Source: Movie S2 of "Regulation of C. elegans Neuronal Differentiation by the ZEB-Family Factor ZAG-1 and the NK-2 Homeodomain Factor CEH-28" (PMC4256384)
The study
The authors ask what two transcription factors, ZAG-1 and CEH-28, do in M4, a motor neuron of the pharynx, the muscular feeding pump at the front of the gut. They use reporter genes in mutants and film feeding movements in living larvae. Pharyngeal muscle can make two kinds of movement: pumps (simultaneous contraction of the anterior and very posterior regions, opening the lumen) and peristalses (a wave-like contraction along the isthmus, the narrow central region).

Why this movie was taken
It shows one untreated first-stage (L1) larva homozygous for the null allele zag-1(hd16); a wild-type larva is filmed separately for comparison. These mutants have an uncoordinated, coiled posture. Larvae hatched without food were put in M9 buffer with OP50 bacteria on an agarose pad under a coverslip. Single panel, transmitted light in grey, no fluorescent marker. Recorded at 25 frames per second and played at 1/5 speed (5 frames per second). No clock or scale bar is visible in the frames supplied.

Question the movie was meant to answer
What movements does the pharynx make in a larva lacking zag-1, where and how often?

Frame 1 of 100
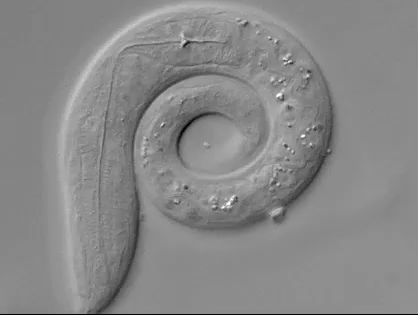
The pharynx of this zag-1 null L1 is between contractions: its cuticle-lined lumen is a thin, closed line running from the head through the corpus, bending sharply with the coiled body in the isthmus, and reaching the grinder, the small refractile plates in the terminal bulb. Behind the bulb, the intestine carries scattered refractile granules, and the rest of the body curls into a tight spiral, matching the mutant's known uncoordinated posture. Body-wall muscle sets that posture, while the pharynx has its own muscles and largely separate nervous system.

In wild-type animals, radially oriented muscle filaments shorten to pull the lumen open. A pump opens the corpus and anterior isthmus while the terminal bulb contracts and turns the grinder; relaxation then expels liquid and traps bacteria. An occasional peristalsis carries that food along the posterior isthmus to the grinder. Earlier work shows that MC neurons drive rapid pumping and M4 is needed for posterior isthmus peristalsis. Pumping survives laser removal of all pharyngeal neurons but is lost when acetylcholine release is abolished or the whole nervous system is silenced (PMC4791602), so the muscle's rhythm is not fully independent of nerves.

The movie asks which of these movements survive without ZAG-1, a transcription factor, and how often. With bacteria supplied, a still pharynx cannot simply be put down to absent food, but a single frame cannot separate a normal pause from a defect.

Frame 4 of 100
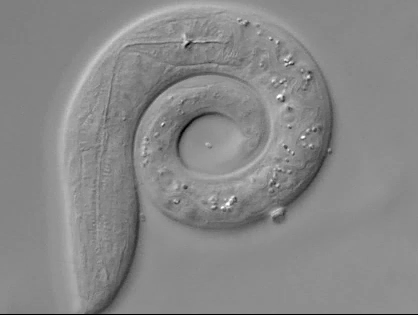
The pharyngeal muscle contracts, in a first probable pump, within about 0.12 s of real time. The corpus lumen stays a closed line at first, then in the last frame turns pale and doubled along its length as the radial filaments pull the cuticle-lined walls apart. A small oval outline also appears near the head tip, probably the most anterior lumen parting. The intestinal granules stay sharp, and the body coil does not move, so a focus change or a tilt of the whole animal is an unlikely explanation.

The terminal bulb contracts at the same time: the grinder slides backward progressively, about twice as far as the intestinal granules just behind it, and the radial striations stand out more. Corpus and bulb activating together are what defines a pump, which suggests the muscle can still be excited without ZAG-1.

The isthmus lumen behind the corpus remains narrow through the bend, with no travelling opening. So short an interval says nothing about whether M4-dependent peristalsis is lost.

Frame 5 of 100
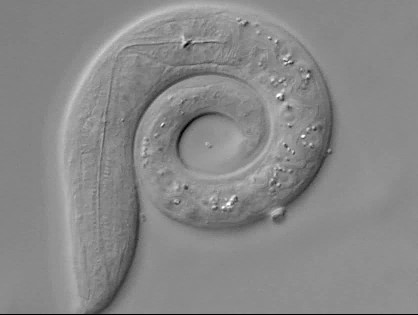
The corpus muscle relaxes, ending the first pump. Within one frame (about 0.04 s), the pale, doubled lumen is again a crisp single line through most of the corpus, as expected when the radial filaments let go and the cuticle-lined walls spring shut. The grinder starts to move forward again, but its plates are still spread, so the bulb has not finished relaxing. The anterior isthmus lumen, just behind the corpus, is also still slightly altered. In wild type the corpus closes before the isthmus, which helps trap bacteria there (PMC4791602).

From the grinder's first backward movement to corpus closure, the contraction took roughly 0.12 to 0.16 s. That is similar to the three or four frames for which the corpus is open in the wild-type larva filmed for comparison, so the contraction was brief but not abnormally so. No inflow of bacteria is visible.

The posterior isthmus lumen stays narrow. A peristalsis would start about now, so M4-dependent movement remains untested.

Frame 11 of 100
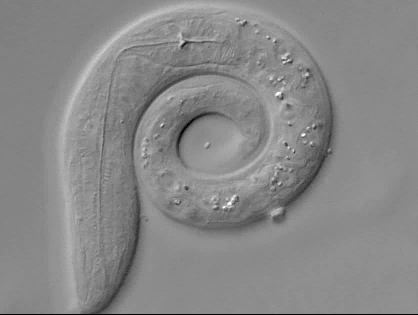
The terminal bulb finishes relaxing, and the pharynx then rests. The grinder slides forward relative to the intestinal granules in the first 0.04 s or so, and its plates close up again within about 0.08 s, as expected if elastic recoil returns them after radial muscle has let go. After that, grinder, granules and head all ease forward together, so the front of the body is moving slowly and the bulb is no longer contracting.

The lumen stays a closed line through the corpus, and its bend in the isthmus becomes rounder, perhaps because the advancing bulb takes tension off the tube.

The bulb therefore completes its relaxation slightly after the corpus, which supports a pump that involves both regions. No opening travels along the posterior isthmus in the 0.24 s after the corpus closed. Wild-type L1 peristalses last only about 0.11 s and follow about 14% of pumps (PMC6499512), so this pump passed without one, but a single miss is what wild type would usually show too.

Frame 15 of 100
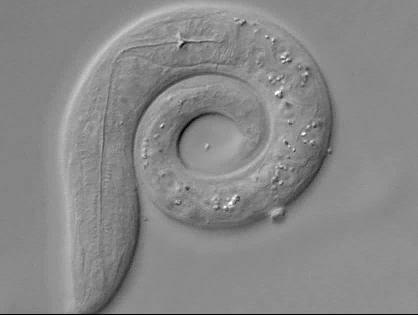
The pharyngeal muscle is at rest. Over these 0.16 s or so, the corpus lumen stays a thin, closed line, the grinder plates neither rotate nor part, and no opening travels through the isthmus. The grinder's drift is tiny and about the same size as that of the intestinal granules, so it reflects slight movement of the whole animal rather than bulb contraction. Faint changes in the texture of the coiled body and in the sharpness of the lumen fit a small tilt or focus change.

This stillness supports the view that the bulb's earlier forward slide was the tail end of a recoil that has now finished. It does not show a pumping defect: wild-type pharynxes also rest between pumps, and peristalsis follows only some pumps. Whether this is an ordinary pause or an unusually long one without ZAG-1 depends on when the next contraction comes.

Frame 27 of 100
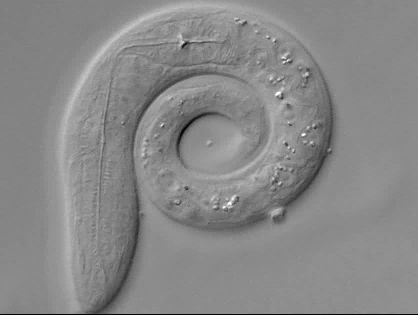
The pharyngeal muscle stays at rest for about 0.4 s, then begins a second contraction in the last 0.08 s or so. Until then the corpus lumen remains a thin closed line and the grinder keeps its place. In the last two frames the grinder slides backward about twice as far as the intestinal granules just behind it, the front of the corpus lumen becomes fainter, and a small thickening appears toward the rear of the corpus. Bulb and corpus moving together fit the first shortening of radial filaments better than a head tilt or a particle in the lumen.

The quiet period since the bulb's recoil lasted about 0.8 s. Wild-type L1s in this kind of preparation pump about 218 times a minute, or once every 0.28 s on average (PMC6499512), so the pause is long by that standard. Weak MC-type excitation is one possible cause, but one pause cannot show it.

No opening travels along the isthmus. A peristalsis could only follow the pump that is now starting.

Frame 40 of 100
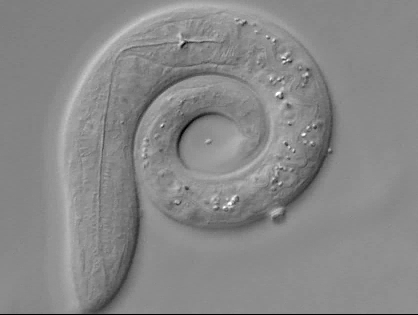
The pharyngeal muscle completes a second pump at the start of this 0.52 s and then rests. Within 0.04 s the corpus lumen turns pale and widely doubled along its length, with striations sharp beside it and the oval outline back near the head tip. In the next frame it is a crisp single line again, as the filaments let go and the cuticle springs shut. The grinder is furthest back when the corpus is open, then slides forward and regains its resting shape over the next 0.08 s or so, as after the first pump. The small thickening seen at the end of the last interval was therefore an early stage of a real contraction.

The two openings lie about 0.96 s apart, against a wild-type average of roughly 0.28 s (PMC6499512). Excitation can thus recur without ZAG-1, but slowly so far.

The posterior isthmus stays thin and closed for more than 0.4 s after the corpus relaxed, far longer than a wild-type peristalsis needs. This pump also passed without one. That fits lost M4 output, but two misses are common in wild type as well.

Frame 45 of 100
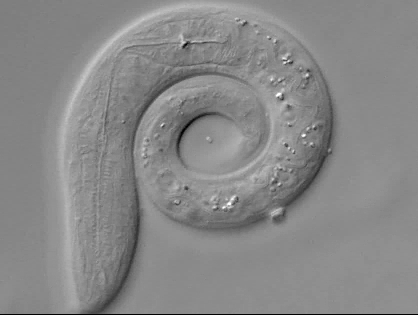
The pharyngeal muscle contracts for a third time, after about half a second of rest. The corpus lumen stays a crisp closed line at first, then shows a small step toward the rear of the corpus, and in the last frame becomes pale and doubled while the cross-striations in the muscle beside it stand out. This fits radial filaments shortening and drawing the cuticle-lined walls apart. The grinder slides backward over the last two or three frames, further than the intestinal granules behind it, so the bulb contracts with the corpus. The bend in the isthmus sharpens, probably because the bulb pulls on the tube.

The same combination has now appeared three times, with openings about 0.96 s and then 0.68 s apart. Pumping without ZAG-1 is therefore repeated and already somewhat uneven in timing, whether muscle or remaining neurons set the pace.

Just ahead of the grinder, the posterior isthmus lumen remains thin and closed. A peristalsis, if M4 can trigger one, would be expected there after the pump, so the next frames matter.

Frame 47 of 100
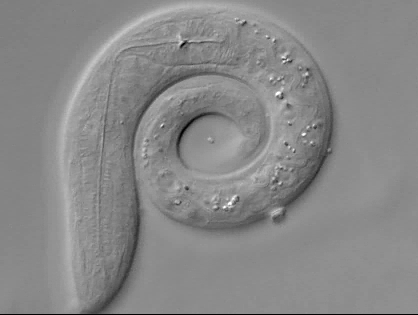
The pharyngeal muscle relaxes from its third pump. Within about 0.04 s the corpus lumen changes from a pale, doubled line back toward a single one, and by 0.08 s it is crisp well into the corpus, as expected when radial filaments let go and the elastic cuticle closes. The terminal bulb follows: the grinder moves forward only part of the way at first, with its plates spread, then slides farther forward than the intestinal granules, while the isthmus bend becomes rounder.

Corpus first and bulb slightly later is the same order as after the two earlier pumps, which strengthens the case for coordinated contractions. The wild-type larva filmed for comparison shows it too, with its grinder still spread a frame or two after the corpus shuts. This sequence therefore appears to survive without ZAG-1.

No inflow of bacteria is visible. The posterior isthmus shows no travelling opening so far, though a peristalsis could still follow.

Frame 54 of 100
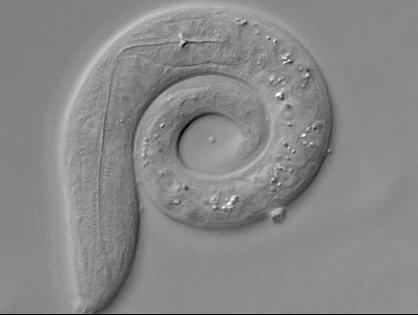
The pharyngeal muscle finishes relaxing and returns to rest. Within roughly 0.08 s the grinder plates regain their resting appearance and settle beside the neighbouring intestinal granules, while the corpus lumen remains a crisp closed line. The plates made the same change after the earlier pumps, so it is probably a small reorientation as the bulb recoils, and part of a stereotyped cycle. Toward the end, grinder, granules and head begin to draw back together while the coil stays still. This is a slow withdrawal of the front of the body by body-wall muscle, and not a bulb contraction.

For about 0.28 s after the corpus relaxed, the lumen between the bend and the grinder stays thin and closed. In the wild-type larva filmed for comparison, the one peristalsis appears in the posterior isthmus within about 0.1 s of corpus closure, so this third pump has passed without one. That fits failed M4 output without ZAG-1, but only about 14% of wild-type L1 pumps are followed by a peristalsis (PMC6499512). If pumps behave independently, wild type would miss three in a row about 64% of the time.

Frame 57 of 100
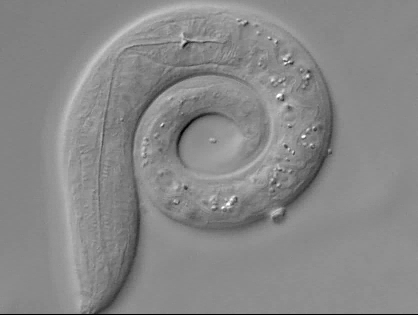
The pharyngeal muscle stays at rest over this 0.12 s. The corpus lumen remains a thin closed line, and the grinder plates neither part nor rotate. Their small backward shift matches that of the nearby intestinal granules, while the coil does not move, so the front of the body is still drawing back and the bulb has not contracted. The muscle striations in corpus and bulb look a little crisper, but with the lumen still shut this more likely reflects a small tilt or focus change than rising tension.

The posterior isthmus also stays closed, now about 0.44 s after the corpus relaxed. A wild-type L1 peristalsis begins right after its pump and lasts about 0.11 s (PMC6499512), so none linked to the third pump can still be expected. That is consistent with lost M4 output but, like the earlier misses, is also common in wild type. The particle turning inside the body coil, perhaps a bacterium, is outside the animal and far from the mouth, so it says nothing about feeding.

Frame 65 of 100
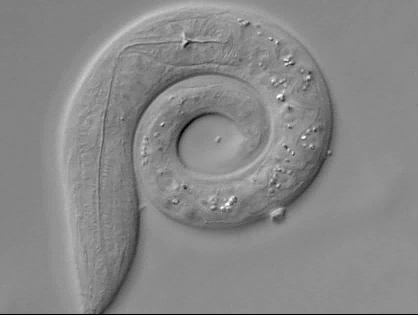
The pharyngeal muscle stays at rest for this whole 0.32 s. The corpus lumen remains a thin closed line, and the grinder plates neither part nor clearly rotate. Their small backward drift is no larger than that of the intestinal granules, and the head draws back with them before pausing. Slow withdrawal of the front of the body therefore explains it better than bulb contraction.

The posterior isthmus lumen is still closed, now about 0.76 s after the corpus relaxed. The third pump has passed without a peristalsis, as the first two did. That fits isthmus muscle receiving no effective M4 signal, although most wild-type pumps lack a peristalsis too.

The present pause, about 0.8 s since the last opening, already resembles the two earlier intervals of 0.96 and 0.68 s. If a slow rhythm is setting the pace, another pump is due about now; an irregular rhythm would make no such prediction.

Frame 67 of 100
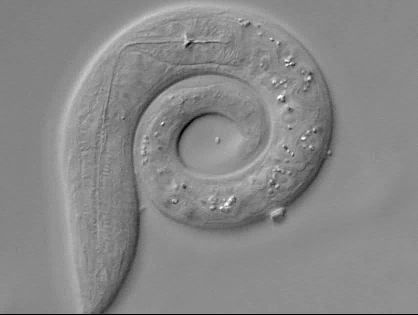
The corpus muscle contracts for a fourth time. The lumen is still a nearly crisp closed line for the first 0.04 s, although the grinder has begun to move back. In the next frame the lumen turns pale and doubled along most of the corpus, and striations stand out in the muscle on both sides. This fits radial filaments shortening and parting the cuticle-lined walls. The grinder slides backward more than the intestinal granules, so the bulb is contracting too.

The same pattern has now occurred four times, so the muscle remains repeatedly excitable without ZAG-1. This opening comes about 0.88 s after the third, following intervals of 0.96 and 0.68 s. Pumping so far is slow, with only modest variation, against a wild-type L1 average of about one pump every 0.28 s (PMC6499512). Reduced MC drive could explain that, but the movie does not report neuron activity.

The posterior isthmus lumen is still closed, but it is too early to say whether a peristalsis will follow.

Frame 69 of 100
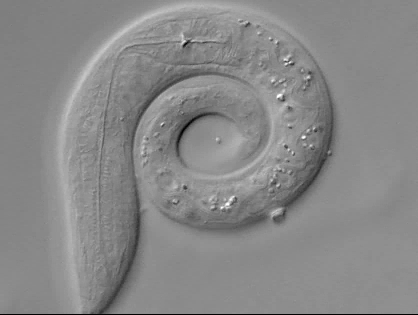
The corpus muscle has already let go, and the terminal bulb completes its relaxation about one frame later. Within 0.04 s the pale, doubled corpus lumen is a crisp single line again, while the grinder is only partly forward and its plates are at their most spread. The anterior isthmus lumen, just behind the corpus, is also briefly altered in this frame. In the next 0.04 s the grinder slides forward past the line of the neighbouring granules' movement, and the isthmus bend becomes rounder, as expected when the bulb recoils.

This sequence has followed all four pumps. It matches the wild-type larva filmed for comparison, whose bulb also stays contracted for a frame or two after the corpus shuts. Excitation therefore still reaches both regions in the normal order without ZAG-1. In other work, corpus and bulb contract together because the muscle is electrically coupled (PMC6499512).

The posterior isthmus lumen stays thin and closed from bend to grinder. A peristalsis, if M4 can drive one, would start about now, so this absence does not yet count.

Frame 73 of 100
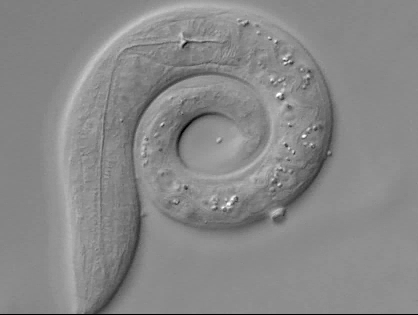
The whole pharynx is back at rest after the fourth pump. The terminal bulb's recoil is already over at the start, and the grinder plates regain their resting appearance over the next few frames. The grinder then moves forward with the intestinal granules and the head, mostly in the last 0.08 s, so the front of the body is extending again and the bulb is not acting. The corpus lumen stays a crisp closed line, so the muscle does not contract again straight away.

The fourth event therefore ends like the earlier ones, which supports a repeatable pump cycle that still includes the bulb without ZAG-1.

The posterior isthmus lumen remains thin and closed from the bend to the grinder, now about 0.2 s after the corpus let go. A wild-type peristalsis starts promptly and lasts about 0.11 s (PMC6499512), so the usual time for one has passed. Its absence fits ineffective M4 output, but most wild-type pumps lack one.

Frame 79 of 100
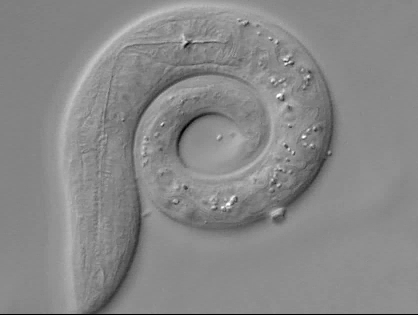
The corpus muscle contracts for a fifth time. The lumen stays a closed line for about 0.16 s, begins to fade at the front of the corpus, and in the last frame turns pale, beaded and doubled along most of its length. Striations sharpen beside it, and the oval outline appears near the head tip, probably the most anterior lumen parting. Over the same 0.12 s the grinder slides backward about twice as far as the intestinal granules, pulling the isthmus lumen straighter and sharpening its bend, as expected if the bulb is contracting.

This opening comes only about 0.48 s after the fourth; the earlier intervals were 0.96, 0.68 and 0.88 s. Pumps in the wild-type larva filmed for comparison come about 0.3 to 0.5 s apart, so without ZAG-1 the muscle can still reach an interval in that range, whether driven by remaining neurons or by its own activity.

The posterior isthmus stayed closed for about 0.4 s after the fourth relaxation, so that pump too passed without a peristalsis. Four misses fit ineffective M4 output, though with a wild-type frequency of about 14% (PMC6499512) they would happen in just over half of such runs anyway.

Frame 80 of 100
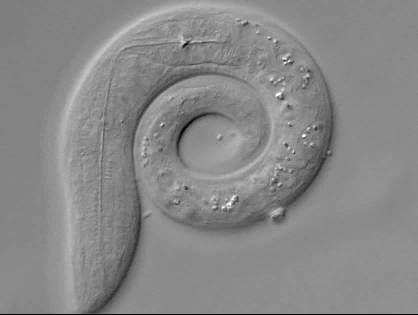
The corpus muscle is relaxing from its fifth contraction, within about 0.04 s. The lumen is again a crisp single line through the rear half of the corpus, as expected when radial filaments let go and the elastic cuticle springs shut. Further forward it stays faint, so that part may lie a little out of focus. The oval outline near the head tip has gone, which supports its having been the most anterior lumen briefly parting.

The terminal bulb is only beginning to recoil: the grinder moves forward slightly more than the intestinal granules, its plates are still spread, and the isthmus bend becomes rounder. This repeats the corpus-then-bulb order, so coordination of the two regions persists without ZAG-1.

The anterior isthmus lumen, just behind the corpus, is slightly altered in this frame, as it was just after each earlier pump, so this short segment probably opens and closes about 0.04 s after the corpus. In wild type such a delay traps bacteria before a peristalsis carries them back (PMC4791602). The posterior isthmus beyond the bend stays thin and closed, and it is too soon to judge peristalsis.

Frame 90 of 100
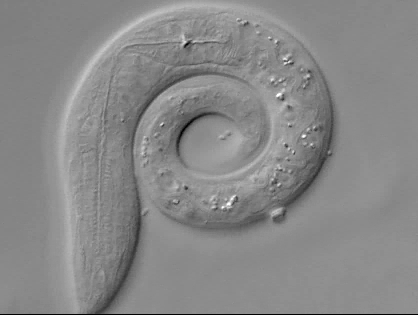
The corpus and terminal bulb finish recoiling, rest for roughly 0.25 s, then contract for a sixth time. By frame 82 the grinder has slid forward relative to the intestinal granules and its plates have regained their resting appearance. Both then hold until about frame 87, while the corpus lumen stays a crisp closed line. The grinder starts back again at frame 88, the front and rear of the corpus are pale and parting at frame 89, and by frame 90 the lumen is doubled over most of its length, with the oval outline back near the head tip and the isthmus stretched straighter.

The openings are now 0.96, 0.68, 0.88, 0.48 and 0.44 s apart, so pumping has become faster in the second half of the film. The last two intervals resemble those of the wild-type larva filmed for comparison, so any loss of excitation without ZAG-1 is not fixed. The cause of the change is not visible.

The posterior isthmus stayed thin and closed for about 0.3 s after the fifth relaxation. Five pumps without a visible peristalsis fit ineffective M4 output, although wild-type peristalses are intermittent too.

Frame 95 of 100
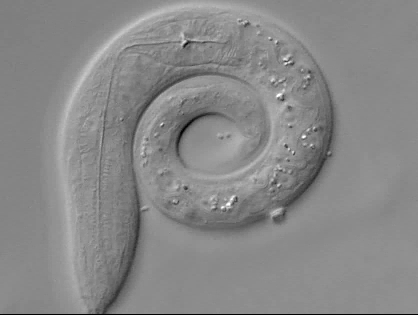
The corpus relaxes from its sixth contraction and the terminal bulb lets go with it, completing another full pump cycle. Within about 0.04 s the pale, doubled lumen is again a crisp single line through the rear corpus, and the oval outline near the head tip fades. The grinder slides forward in that same frame, though its plates need one more to regain their resting appearance, so the bulb lags less than in the earlier pumps. Afterwards the grinder, granules and head draw slowly back together, a second withdrawal of the front of the body, while the corpus lumen stays closed. The front of the lumen stays faint throughout, which is probably focus.

The six openings span about 3.4 s, averaging one every 0.69 s, or roughly 87 per minute, against about 218 per minute in wild-type L1s (PMC6499512). Without ZAG-1, corpus and bulb still pump together, but this larva is slower than that average.

The posterior isthmus stays thin and closed for about 0.2 s after this relaxation, with no wave toward the grinder. That again fits ineffective M4 output.

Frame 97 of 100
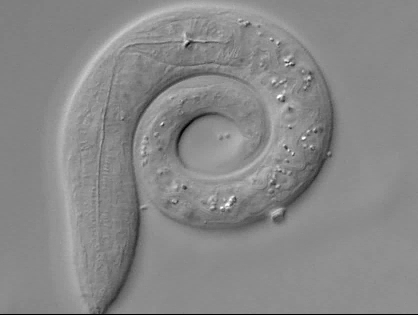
The pharyngeal muscle is starting a seventh contraction, about 0.28 s after the sixth was seen. Corpus and bulb stay at rest for the first 0.04 s. In the next frame the corpus lumen develops a small step midway, fades toward the isthmus bend and looks beaded further forward. The grinder slides backward more than the intestinal granules, as in earlier contractions, so the bulb is contracting too.

The opening is still partial: the rear corpus lumen is mostly a single line. A similar local step or thickening came just before the second and third pumps, so it is probably the usual first stage, with one part of the corpus parting slightly ahead of the rest. Intervals have shortened again, and a fast rhythm remains possible without ZAG-1.

The posterior isthmus lumen is still thin and closed ahead of the grinder, now about 0.24 s after the sixth relaxation, so that pump has also passed without a peristalsis. That adds to the case for ineffective M4 output.

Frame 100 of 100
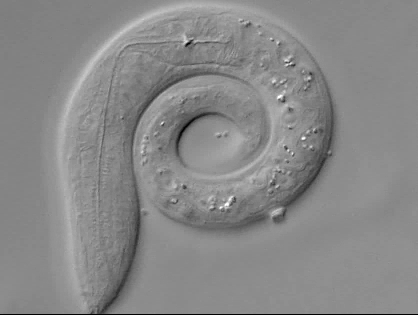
The corpus completes a seventh contraction and the bulb begins to follow it back to rest. The corpus lumen turns pale, beaded and doubled along much of its length for one frame, then within 0.04 s is largely a single line again. The grinder stays back at first, then edges forward in the last frame as the isthmus bend rounds. The partial opening at frame 97 was therefore an early stage of a real pump.

Seven pumps in about 4 s, at intervals of 0.96, 0.68, 0.88, 0.48, 0.44 and 0.32 s, show that corpus and bulb contract together repeatedly without ZAG-1. The posterior isthmus never visibly opened; the film ends too soon to judge the seventh pump, but the earlier six passed without a peristalsis. This pattern fits selective failure of M4 output. It is not proof: with peristalsis after about 14% of wild-type L1 pumps (PMC6499512), six misses in a row would be expected in about 40% of such runs if pumps behave independently.

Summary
Radial pharyngeal muscle pulls the cuticle-lined lumen open, and elastic recoil shuts it. A pump combines corpus and terminal bulb contraction; in wild type, some pumps are followed by an M4-dependent peristalsis in the posterior isthmus. Over about 4 s, this zag-1 null L1 made seven probable pumps, with the corpus most open near 0.1, 1.1, 1.8, 2.6, 3.1, 3.6 and 3.9 s. In each, the grinder slid backward over about 0.12 s while the corpus lumen first parted locally and then turned pale and doubled for one or two frames. The corpus closed within about 0.04 s, and the bulb usually finished its recoil one frame later. The anterior isthmus just behind the corpus also changed about a frame late in six of the seven. The longest interval was just under 1 s; the last three were about 0.5 to 0.3 s. The posterior isthmus lumen stayed thin and closed throughout. The body-wall muscle held the tight coil, while the front of the body slowly slid back and forth.

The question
Partly answered. Without ZAG-1, this larva's corpus and terminal bulb contract together, seven times in about 4 s, one every 0.63 s on average (roughly 96 per minute, unevenly spaced). Frames 4, 28, 45, 67, 79, 90 and 98 show the openings; frames 12–25 and 48–64 show rest. Wild-type L1s in the same kind of preparation average about 218 pumps per minute (PMC6499512), and the paper's wild-type larva pumps about every 0.3 to 0.5 s, so this larva is slower overall but reached similar intervals late on. No peristalsis was visible: the first six pumps passed without one, and the film ends too soon after the seventh. This fits lost M4 output, but only about 14% of wild-type L1 pumps are followed by a peristalsis (PMC6499512). In the paper's wild-type film only one of five is. If pumps are independent, six misses would occur in about 40% of wild-type runs of this length, so this film alone cannot establish the loss. Isthmus muscle is unlikely to be at fault: a separately filmed zag-1 larva given the acetylcholine receptor agonist arecoline shows clear isthmus contractions after both its pumps.

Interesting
1. The corpus closes before the anterior isthmus and, usually, before the bulb finishes recoiling. The wild-type larva's bulb also stays contracted a frame or two longer than its corpus, and delayed isthmus relaxation is known to help trap bacteria (PMC4791602). I am fairly sure of the order, so ZAG-1 is probably not needed for it. Its cause could be M3 neurons speeding corpus relaxation, or muscle properties. Faster filming with electropharyngeograms, in animals with and without M3, would test it.

2. Intervals fell from about 0.7–1.0 s to 0.3–0.5 s. This could be a burst building up as neurons such as MC become active, or chance in an irregular rhythm. Confidence is low with six intervals. Minutes-long recordings of many larvae, with MC ablated, would separate these.

3. The corpus lumen closed to a thin line with no visible bacterial plug. Animals lacking M4 function often pack bacteria in the corpus and anterior isthmus, so these pumps may trap little food, or the larva may have fed only briefly. I am moderately sure no large plug is present, since small ones could be missed. Feeding fluorescent bacteria or beads over time, beside M4-ablated controls, would test this.

